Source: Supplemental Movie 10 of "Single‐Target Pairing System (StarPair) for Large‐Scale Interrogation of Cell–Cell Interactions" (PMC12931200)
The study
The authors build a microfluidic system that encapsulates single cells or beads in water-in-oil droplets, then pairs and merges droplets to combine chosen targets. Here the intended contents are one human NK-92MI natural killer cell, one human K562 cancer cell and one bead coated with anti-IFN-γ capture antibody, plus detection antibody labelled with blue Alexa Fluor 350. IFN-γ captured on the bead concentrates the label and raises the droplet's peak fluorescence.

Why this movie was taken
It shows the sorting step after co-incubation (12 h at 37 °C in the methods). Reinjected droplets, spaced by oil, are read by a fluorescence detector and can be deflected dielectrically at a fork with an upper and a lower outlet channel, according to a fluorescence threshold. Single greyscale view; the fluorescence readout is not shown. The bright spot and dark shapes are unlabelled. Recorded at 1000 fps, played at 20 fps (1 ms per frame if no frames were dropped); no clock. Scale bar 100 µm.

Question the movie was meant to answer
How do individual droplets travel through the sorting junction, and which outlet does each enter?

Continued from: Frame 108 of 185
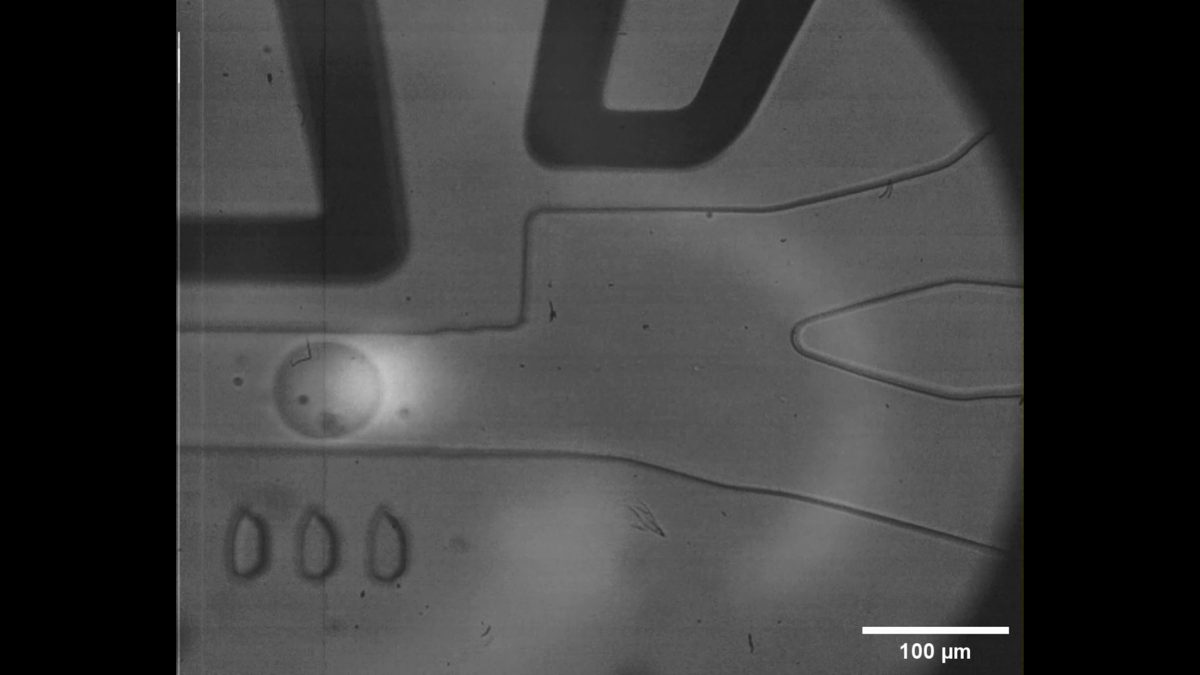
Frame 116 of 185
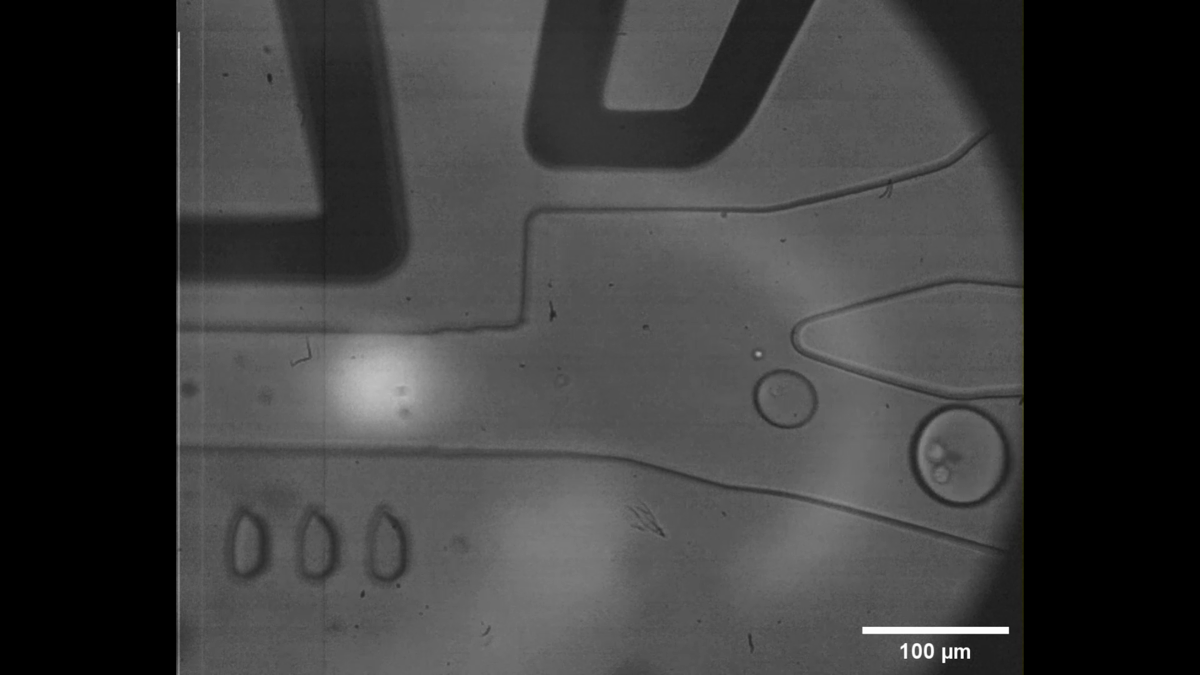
The eighth droplet follows the default route, and a droplet only about 42 µm across follows it, so two of eight full-size droplets have been selected. The eighth rises about 18 µm, slows to roughly 35 µm/ms and enters the lower outlet without pointing toward the electrode. Its paired bodies, probably cells, stay together as they turn, while the compact probable bead moves beside them. This fits adhesion better than chance neighbours, yet contact need not bring enough IFN-γ secretion to pass the threshold.

The small droplet holds about a quarter of the volume and shows at most one clear, faint body, so it is probably an unmerged partner or a fragment rather than a complete NK–target–bead chamber. It crosses the light at about 105 µm/ms, faster than the eighth, probably because it rides in the fast centre of the flow. It then sinks beneath the divider tip, heading for the lower outlet. Its weaker expected dielectrophoretic pull makes its route less informative about signal.

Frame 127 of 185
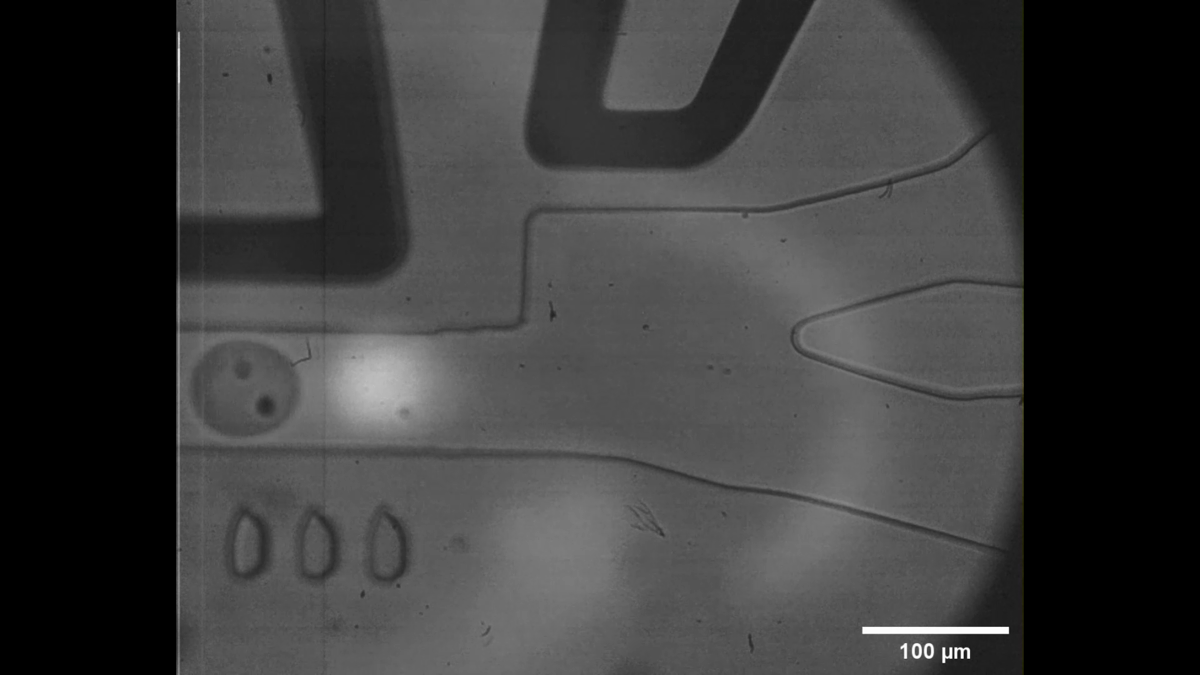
The eighth droplet and the small one behind it both finish in the lower outlet, and the sorter empties before its next decision. The small droplet covers about 60 µm/ms beneath the divider, down from about 105 at the light. Near the exit it shows one distinct bright body, which fits a lone cell and strengthens the reading of an unmerged partner or fragment. With no bead visible, it would lack the site where IFN-γ concentrates the label.

Several small oil-borne bodies follow at about 50–65 µm/ms, and every one that can be traced past the divider goes down. These bodies should barely feel dielectrophoresis, so they are good evidence that the lower branch is the default.

The ninth droplet, about 70 µm long, now arrives just short of the light, roughly 20 ms after the eighth, so spacing is uneven. It carries a compact dark body, probably the bead, and a paler one, probably a cell, clearly apart. A second cell may be hidden or missing. It is still unread.

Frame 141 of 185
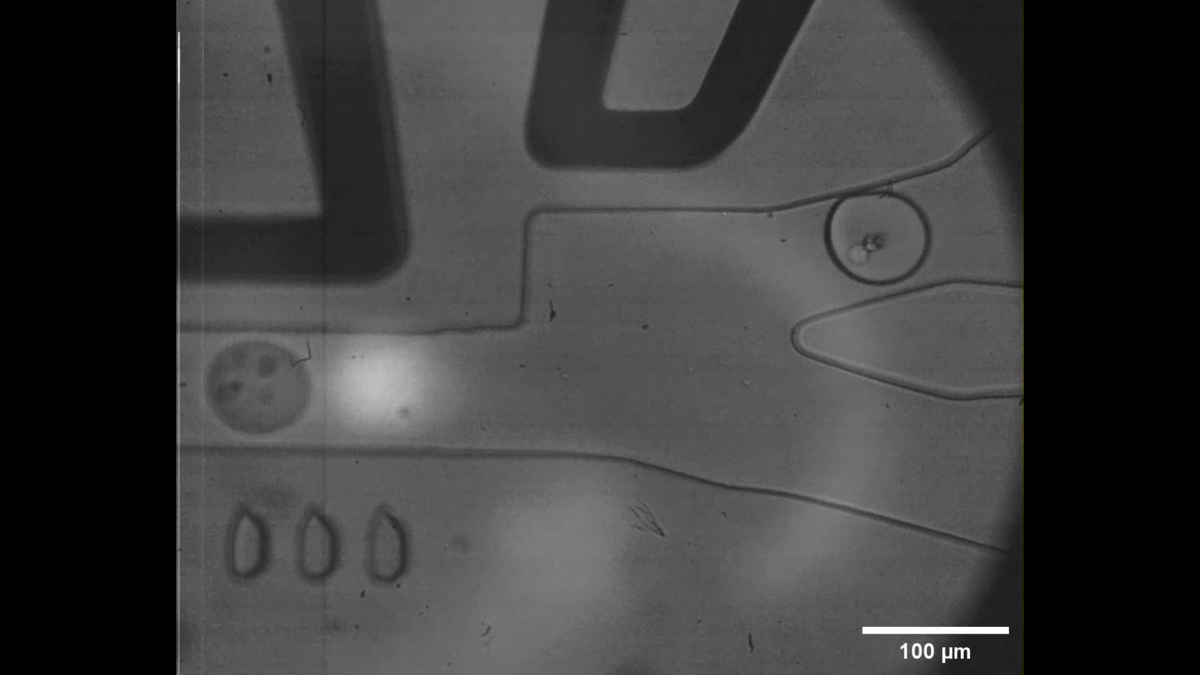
The ninth droplet becomes the third of nine full-size droplets to enter the upper outlet, again as expected for IFN-γ above threshold, though no readout is shown. Its front already leans toward the electrode just past the light. It rises nearly 80 µm to the wall, stretches to about 90 µm and slows to roughly 12 µm/ms, then rounds up and speeds to about 20 µm/ms, as if the pull were fading. Small bodies in mid-channel meanwhile go below the divider at about 60 µm/ms, so this was not the default path. A faint speck close to the upper wall does pass into the upper outlet, at about 25 µm/ms, probably with the slower oil there.

The doubted second cell now appears: bodies about 15 and 11 µm wide would suit K562 and NK-92MI, near a dark probable bead with a small companion. They start spread out, then line up and gather within about 5 ms. Internal flow probably brings them together or makes them overlap, so this cluster is not evidence of a synapse.

The tenth droplet, with at least four bodies, waits unread just before the light.

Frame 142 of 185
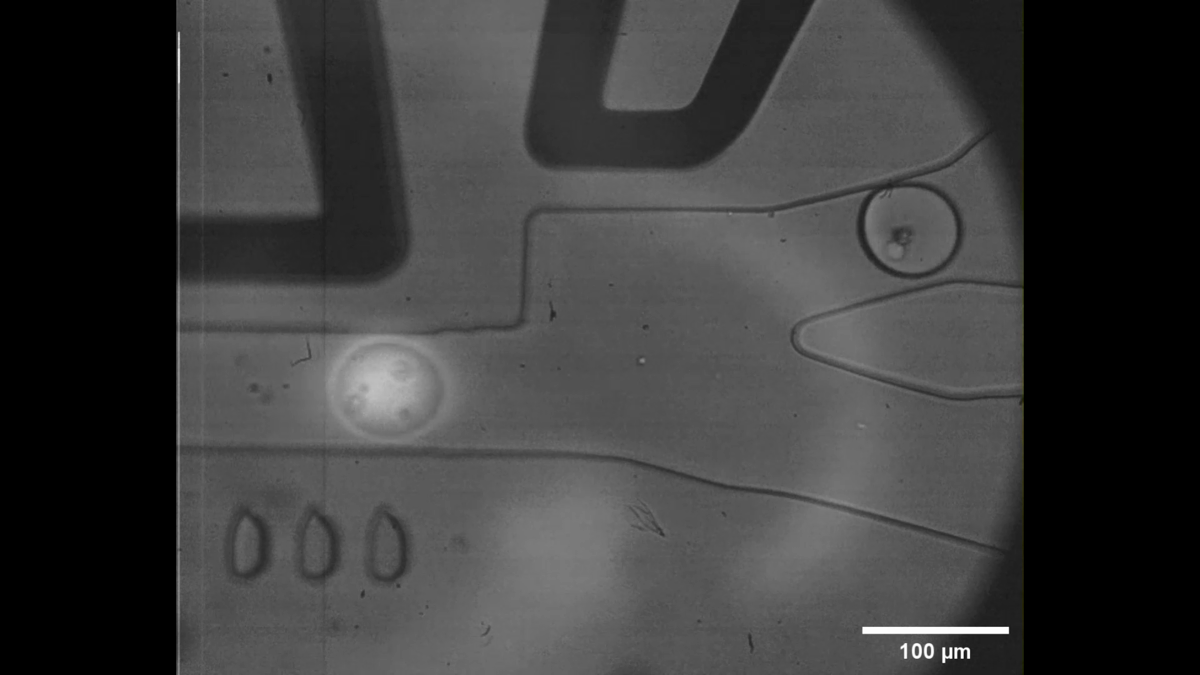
The tenth droplet is now being read, while the ninth carries on up the upper outlet. The tenth moves about 89 µm in 1 ms into the light, where label on its bead would give the brief peak that is compared with the threshold. It stays round and level, so its outlet is open. A dark body at its rear, probably the bead, and a paler one near its front, possibly a cell, keep nearly the same positions within the droplet. The lower body near its front matches a mark already in the light before it arrived, so it should not be counted; glare may hide others.

The ninth advances about 22 µm, following the rising wall. Its pale probable cell swings a few µm forward beneath the darker cluster, which lags slightly. Slow internal circulation probably does this, still no evidence of adhesion. Some 360 µm separates the two droplets, so a new pull should act on the tenth alone.

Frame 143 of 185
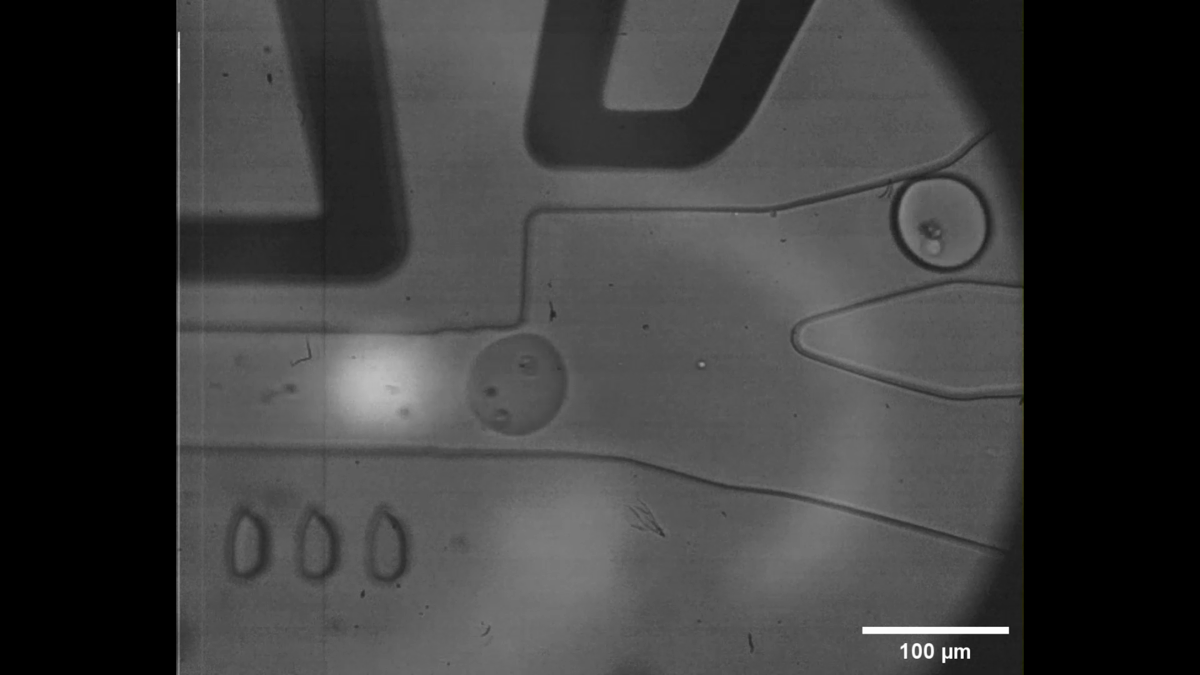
The tenth droplet has now been read and, at this moment, shows no sign of selection. It leaves the light at about 89 µm in 1 ms, and its front is past the step in the wall, yet it stays round and rises only about 3 µm. Droplets three, five and nine already leaned toward the electrode just past the light, so the default route now looks more likely, though a late pull remains possible.

Out of the glare, it shows three clear bodies: a compact dark one, probably the bead, and two textured ones about 12–13 µm wide, probably cells. The probable cells lie about 40 µm apart, so no NK–target conjugate is present now. They could have met during incubation, since captured IFN-γ outlasts contact. The mark excluded earlier remains in the light, while the lower body was probably hidden by glare.

The ninth advances another 22 µm up its outlet; its pale body slips a few µm forward beneath the lagging cluster, again suggesting loose contents.

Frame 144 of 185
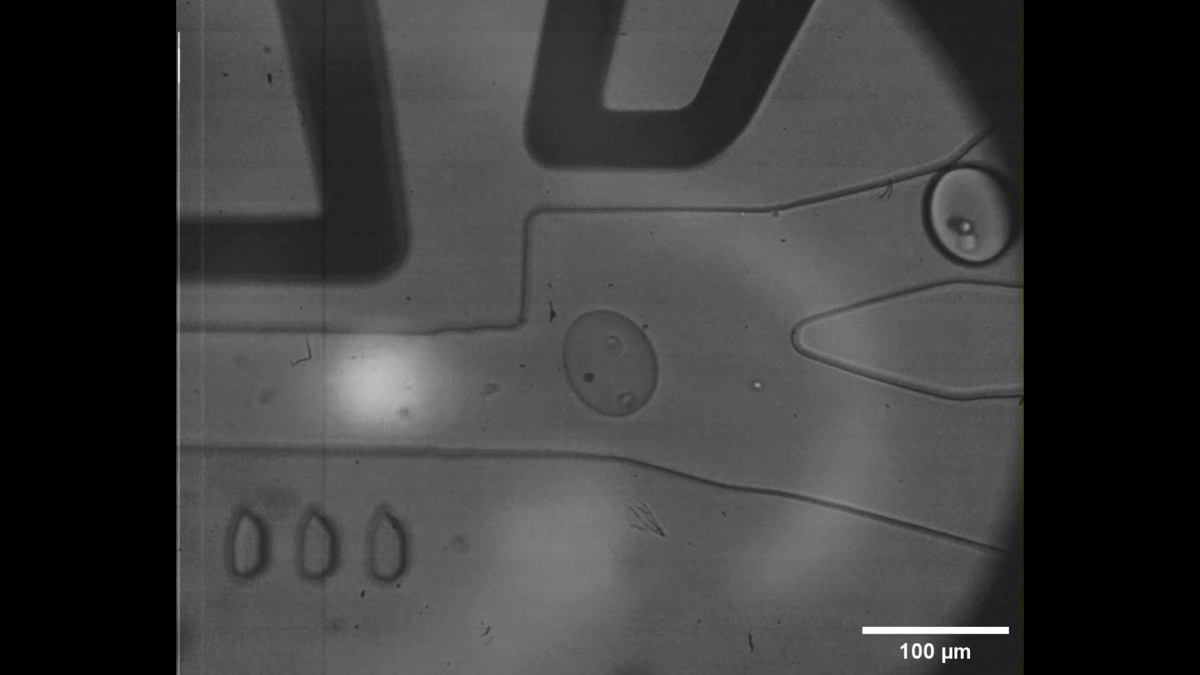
The tenth droplet enters the wide chamber as an unselected droplet should, repeating the fourth almost exactly. It slows to about 63 µm in 1 ms, rises about 14 µm and stretches slightly across the flow. It forms no point toward the electrode and stays well clear of the upper wall, so spreading oil probably explains the rise. A small bright body ahead already sinks about 14 µm toward the lower branch, the course this droplet will probably take; its outlet is not yet settled.

As the droplet decelerates, its lower probable cell sweeps about 23 µm forward relative to the droplet, while the upper one and the probable bead shift only a few µm. That cell is therefore not attached to the bead, and the two probable cells remain some 40 µm apart. Internal flow probably moves it.

The ninth droplet advances about 20 µm and shortens along the flow, as the third and fifth did, with its clustered contents still together.

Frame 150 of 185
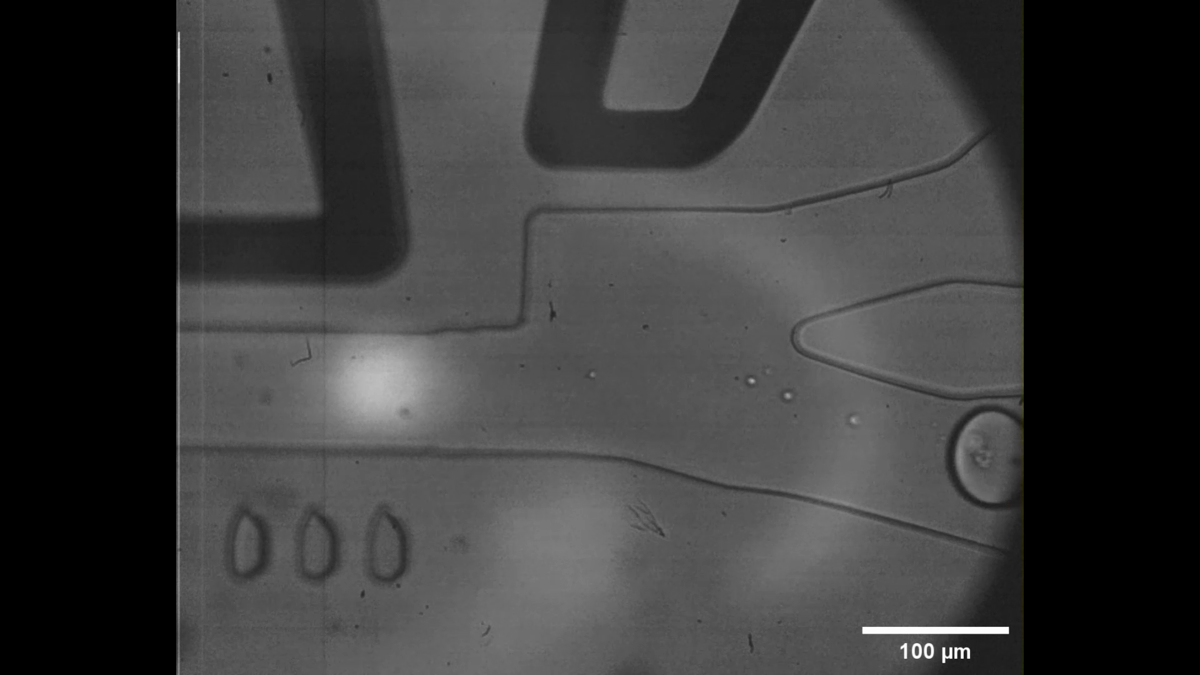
The tenth droplet goes unselected into the lower outlet, as its lack of lean predicted, so three of ten full-size droplets have gone up. After its small rise it slows to about 35 µm/ms, sinks nearly 70 µm over the last 5 ms and speeds to about 50 µm/ms as it enters the branch, always nearly round. Too little bead-bound IFN-γ would explain this, but the readout is not shown.

Inside, the two probable cells, about 40 µm apart when it entered the chamber, come together within a few milliseconds. One is briefly indistinct as they pass; then they lie side by side and finally overlap, with the bead apart. Synapse formation takes minutes, so internal flow or overlap in projection must explain this. It shows directly that contact here need not mean an NK–target conjugate, which weakens such readings in earlier droplets.

Small oil-borne bodies sink in its wake, and the ninth droplet has left by the upper outlet.

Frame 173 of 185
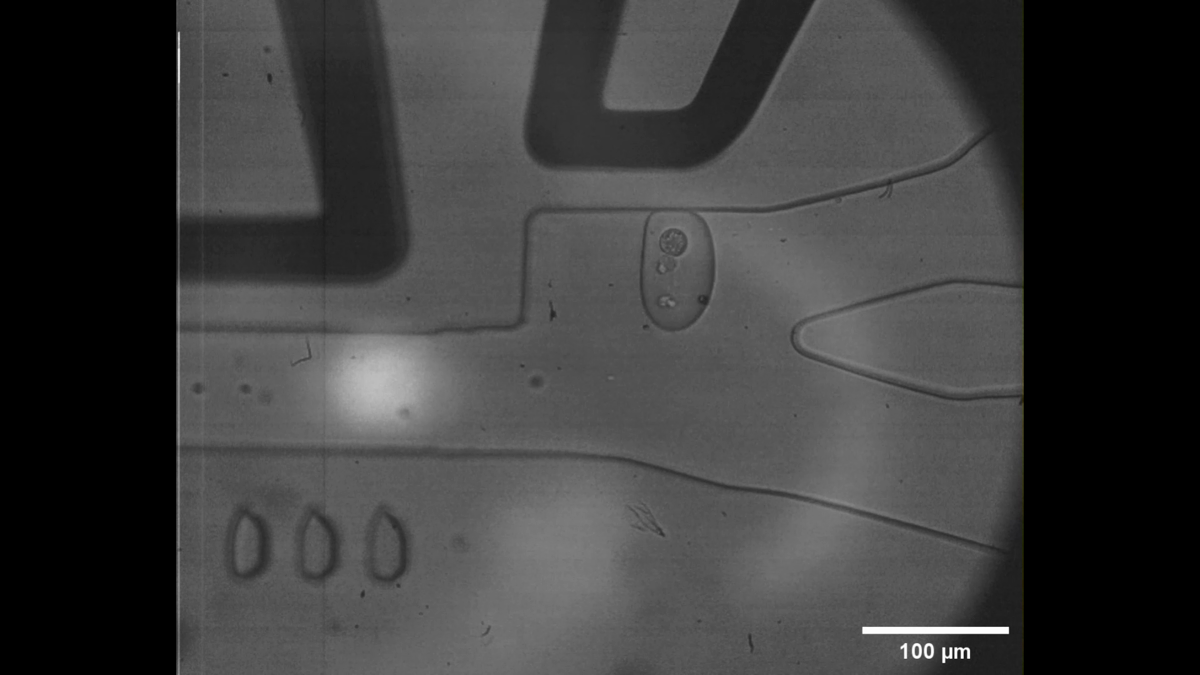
The sorter again separates neighbours: the eleventh droplet takes the default lower outlet, while the twelfth is pulled to the upper wall, as expected for IFN-γ above threshold, though no readout is shown. The eleventh rises about 19 µm, then sinks more than 60 µm, staying almost round. It shows two touching bodies, probably cells, which turn about each other without separating during the whole crossing, and no distinct bead. That fits adhesion better than most pairs so far, but if the bead is missing rather than hidden, even a secreting NK cell would give no concentrated peak.

The twelfth leaves the light round and nearly level, but within 4 ms its centre rises about 80 µm. It now presses against the wall beneath the electrode, drawn out to about 80 µm across the flow, so the upper outlet is likely. A small body behind it stays on the channel's midline, consistent with weak dielectrophoresis on small objects.

Inside, a textured body about 19 µm wide, a size that fits K562, lies beside a smaller one, possibly NK-92MI. A compact dark body, probably the bead, and a granular body that could be debris lie apart.

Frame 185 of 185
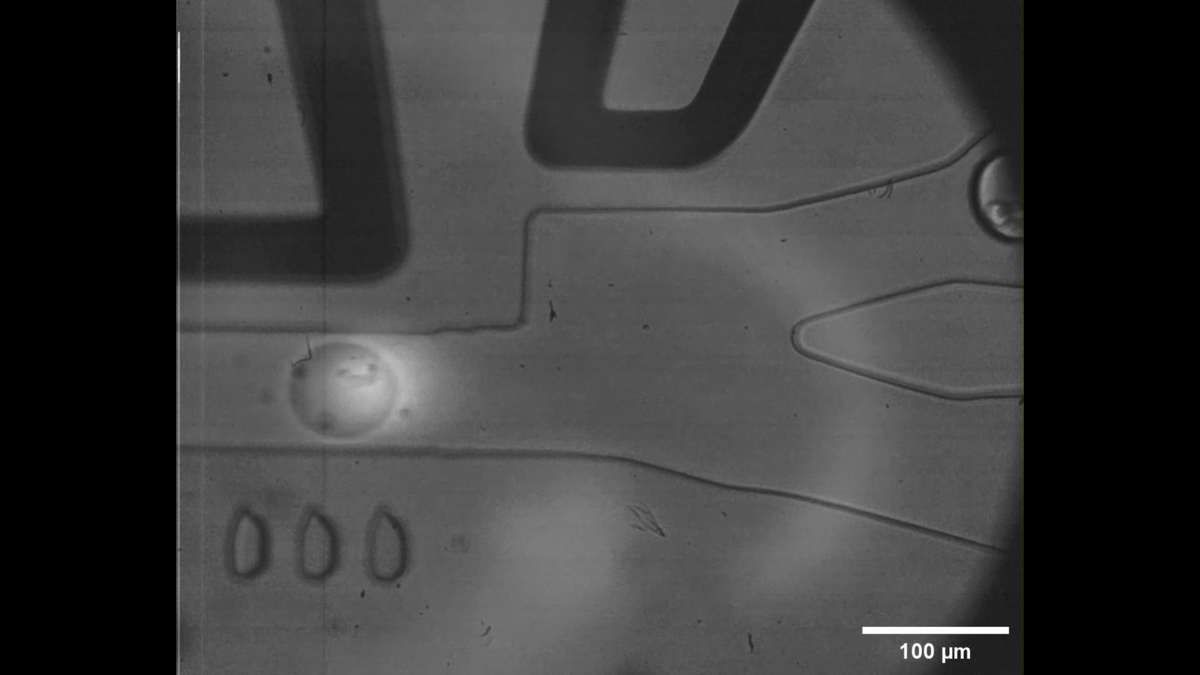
The twelfth droplet completes its passage into the upper outlet, so four of twelve full-size droplets have gone up, as expected for IFN-γ above threshold, though no readout is shown. Surface tension rounds it up within 2 ms as the pull weakens, and it speeds from about 16 to 22 µm/ms. The probable K562 and the compact probable bead stay on opposite sides, while the granular bodies drift in beside the smaller possible NK cell. They show as separate bright pieces, which fits debris or a dying cell, but internal flow could gather them without adhesion.

A small droplet, about 39 µm across with one visible body, passes right behind, rises about 23 µm, then sinks into the lower outlet. It is probably another unmerged partner or fragment, and it shows that neighbouring droplets can be separated.

The thirteenth is now in the light, round and level, with several bodies inside; the movie ends before its outlet is decided.

